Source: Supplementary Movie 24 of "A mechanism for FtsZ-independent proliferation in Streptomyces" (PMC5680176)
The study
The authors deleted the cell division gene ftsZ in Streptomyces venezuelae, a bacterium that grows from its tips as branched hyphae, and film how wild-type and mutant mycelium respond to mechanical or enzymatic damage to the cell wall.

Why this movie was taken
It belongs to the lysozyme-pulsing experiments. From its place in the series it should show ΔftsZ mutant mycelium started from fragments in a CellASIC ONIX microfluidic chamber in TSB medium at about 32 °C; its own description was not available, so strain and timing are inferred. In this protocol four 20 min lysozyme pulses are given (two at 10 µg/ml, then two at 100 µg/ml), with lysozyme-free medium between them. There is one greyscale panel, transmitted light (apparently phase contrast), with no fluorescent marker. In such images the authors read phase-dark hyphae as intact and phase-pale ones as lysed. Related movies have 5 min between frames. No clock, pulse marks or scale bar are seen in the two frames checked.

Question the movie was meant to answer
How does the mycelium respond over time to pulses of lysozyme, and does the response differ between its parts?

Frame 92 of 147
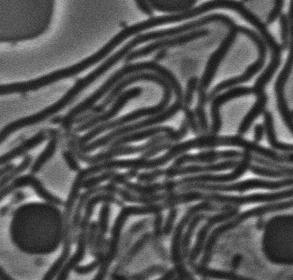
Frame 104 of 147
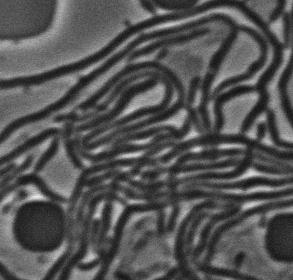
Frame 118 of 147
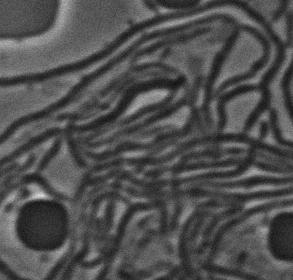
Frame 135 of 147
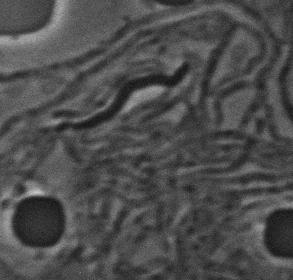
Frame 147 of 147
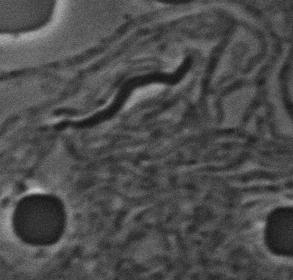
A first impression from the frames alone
One side branch stays densely phase-dark, with a fixed basal limit, while its parent and sister branch drain. Seen: the branch stays dark to the end and its apex creeps forward, while the shaft, arch and flank branch fade. From about frame 130 the dark contents end at the same place. That limit seems to lie at or slightly beyond the shaft's line, on the flank-branch side, so the preserved compartment may include the junction itself. Known: S. coelicolor ftsZ mutants lack cross-walls but make cross-membranes, and membranes without wall can block diffusion (PMC4909990). Inference: a membrane partition near the branch point held against a drained neighbour. A separate hypha crossing the shaft, or a partition of another kind, is not excluded.

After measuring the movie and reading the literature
One side branch survives while its parent drains
After enzyme pulses that weaken the cell wall, one side branch of a bacterium that cannot build dividing walls stayed intact and kept growing while the filament it sprouted from emptied; its dark contents ended at the branch point, which the authors had already reported.

Streptomyces hyphae lacking FtsZ make few or no cross-walls, so damage to the wall should empty a whole connected mycelium. In this movie almost everything in view turns pale, but one side branch does not. The tests that would show what closes it (membrane dye, photobleaching, z-stack, electron microscopy) do not exist for this event, so the barrier itself is inferred.

The survival is real. On a drift-corrected path the branch stayed dark (37.0 at frame 100, 31.7 at frame 145) while the opposite flank branch went from 38.0 to 54.4. The arch and shaft also paled once measured away from the survivor. Some contrast loss is field-wide, since the pillar halo fell too, but the survivor kept its span. Its tip stalled around frames 91-99 and then grew about 16 px between frames 122 and 146.

The basal limit settles later than the first reader said: its fitted edge moved from 30.1 px at frame 124 to 24.3 at frame 134, then held at 23.7. It lies beyond the shaft, in the base of the flank branch. The shift could be slight growth or the fading of what lay beside it. The flank branch budded from the shaft at frames 62-64 and the survivor from the opposite side at about 71-75, so a crossing hypha is unlikely but not excluded.

The shaft beside the junction paled at about frames 93-98 but was dark again at frame 101. That counts against early lysis there, and I have dropped the idea.

The pattern repeats cleanly in 2 of 5 other movies, 20 and 23. Movies 22, 25 and 26 also show survivors, but their ends cannot be assigned to a branch base. No wild-type movie was opened.

The paper already says this. The description of this very movie calls it a clear example of fragment survival. The text says survivors in Movies 22-26 are bounded by a tip and a branch site, Fig. 3a shows one, and Fig. 5 models membrane retraction and resealing at the branch.

The reader's inference of a membrane partition is partly supported. Some membrane closure is needed for the branch to keep growing, but this movie cannot tell a partition already present from resealing. Cross-membranes that block diffusion are reported in S. coelicolor; the present authors regard them as a product of cell death. I favour resealing. What remains beyond the paper is one detail in one event: the preserved unit includes the junction.

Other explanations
1. A cross-membrane already at the junction (the first reader's inference). For: in S. coelicolor ftsZ hyphae 368 cross-membranes in 77 hyphae, one per 7.16 um, and in FRAP on an eGFP strain membranes without wall were impermeable in 77% of cases; no spill seen here. Against: the source authors did not find such structures in intact S. venezuelae hyphae and think them a product of cell death. The transient paling of the shaft no longer supports it, since the shaft darkened again. Not testable in transmitted light. About 0.15-0.2.
2. A separate hypha crossing the shaft. For: dense area, no z-stack, and the dark contents pass straight across the shaft line. Against: the two branches bud from the shaft at different times. About 0.08.
3. Focus, halo or crowding artefact. For: pillar halo also falls and the proximal branch darkens as neighbours fade. Against: the survivor keeps its span while neighbours collapse in the same frames, and its tip advances. About 0.02 for the whole effect; more likely for the 6 px base shift.
4. A residual FtsZ-dependent cross-wall. Against: the strain is described as an ftsZ deletion. Negligible.

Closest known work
Nearest: PMC5680176 (source, opened): same movie, same event, same branch-site boundary and a resealing model. Left as new: only the detail that the dark compartment spans the junction and a short stub beyond it, in 1 event.
PMC4909990 (opened at passages): cross-membranes in S. coelicolor wild type and ftsZ mutant, FRAP barriers; same idea of wall-free compartments, but another species, no lysozyme survival of a branch and no branch-point sealing in the passages read.
PMC4990651 (opened at passages): 1-um cross-membrane compartments in young hyphae, also in the ftsZ null mutant, with lysozyme protoplasts of similar size; not survival at branch points.
PMC8748795 (search listing only, not opened): sepX mutants of S. venezuelae grow without cross-walls.
Searches for regrowth inside lysed hyphae found no closer paper.

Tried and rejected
Drift and frame repetition: drift present and corrected, no repeats. Crossing hypha: both branches traced back to buds on the shaft, made unlikely. Global fading or focus as the whole cause: rejected by same-frame comparison, although some field-wide contrast loss is real. Strictly fixed base from frame 124 or 130: rejected, it settles at about frame 134. Early lysis of the shaft at frames 91-100: rejected, paling reverses at about frame 101. Basal regrowth as strong as in Movie 20: not seen here; the comparison measure finds it in Movie 20, though its right edge is noisy and jumps. Movie 22 as a clean repeat: withdrawn after tracing its ends. Pulse times: not recoverable; the tip stall and the drop in frame-to-frame change from about frame 92 may mark one.

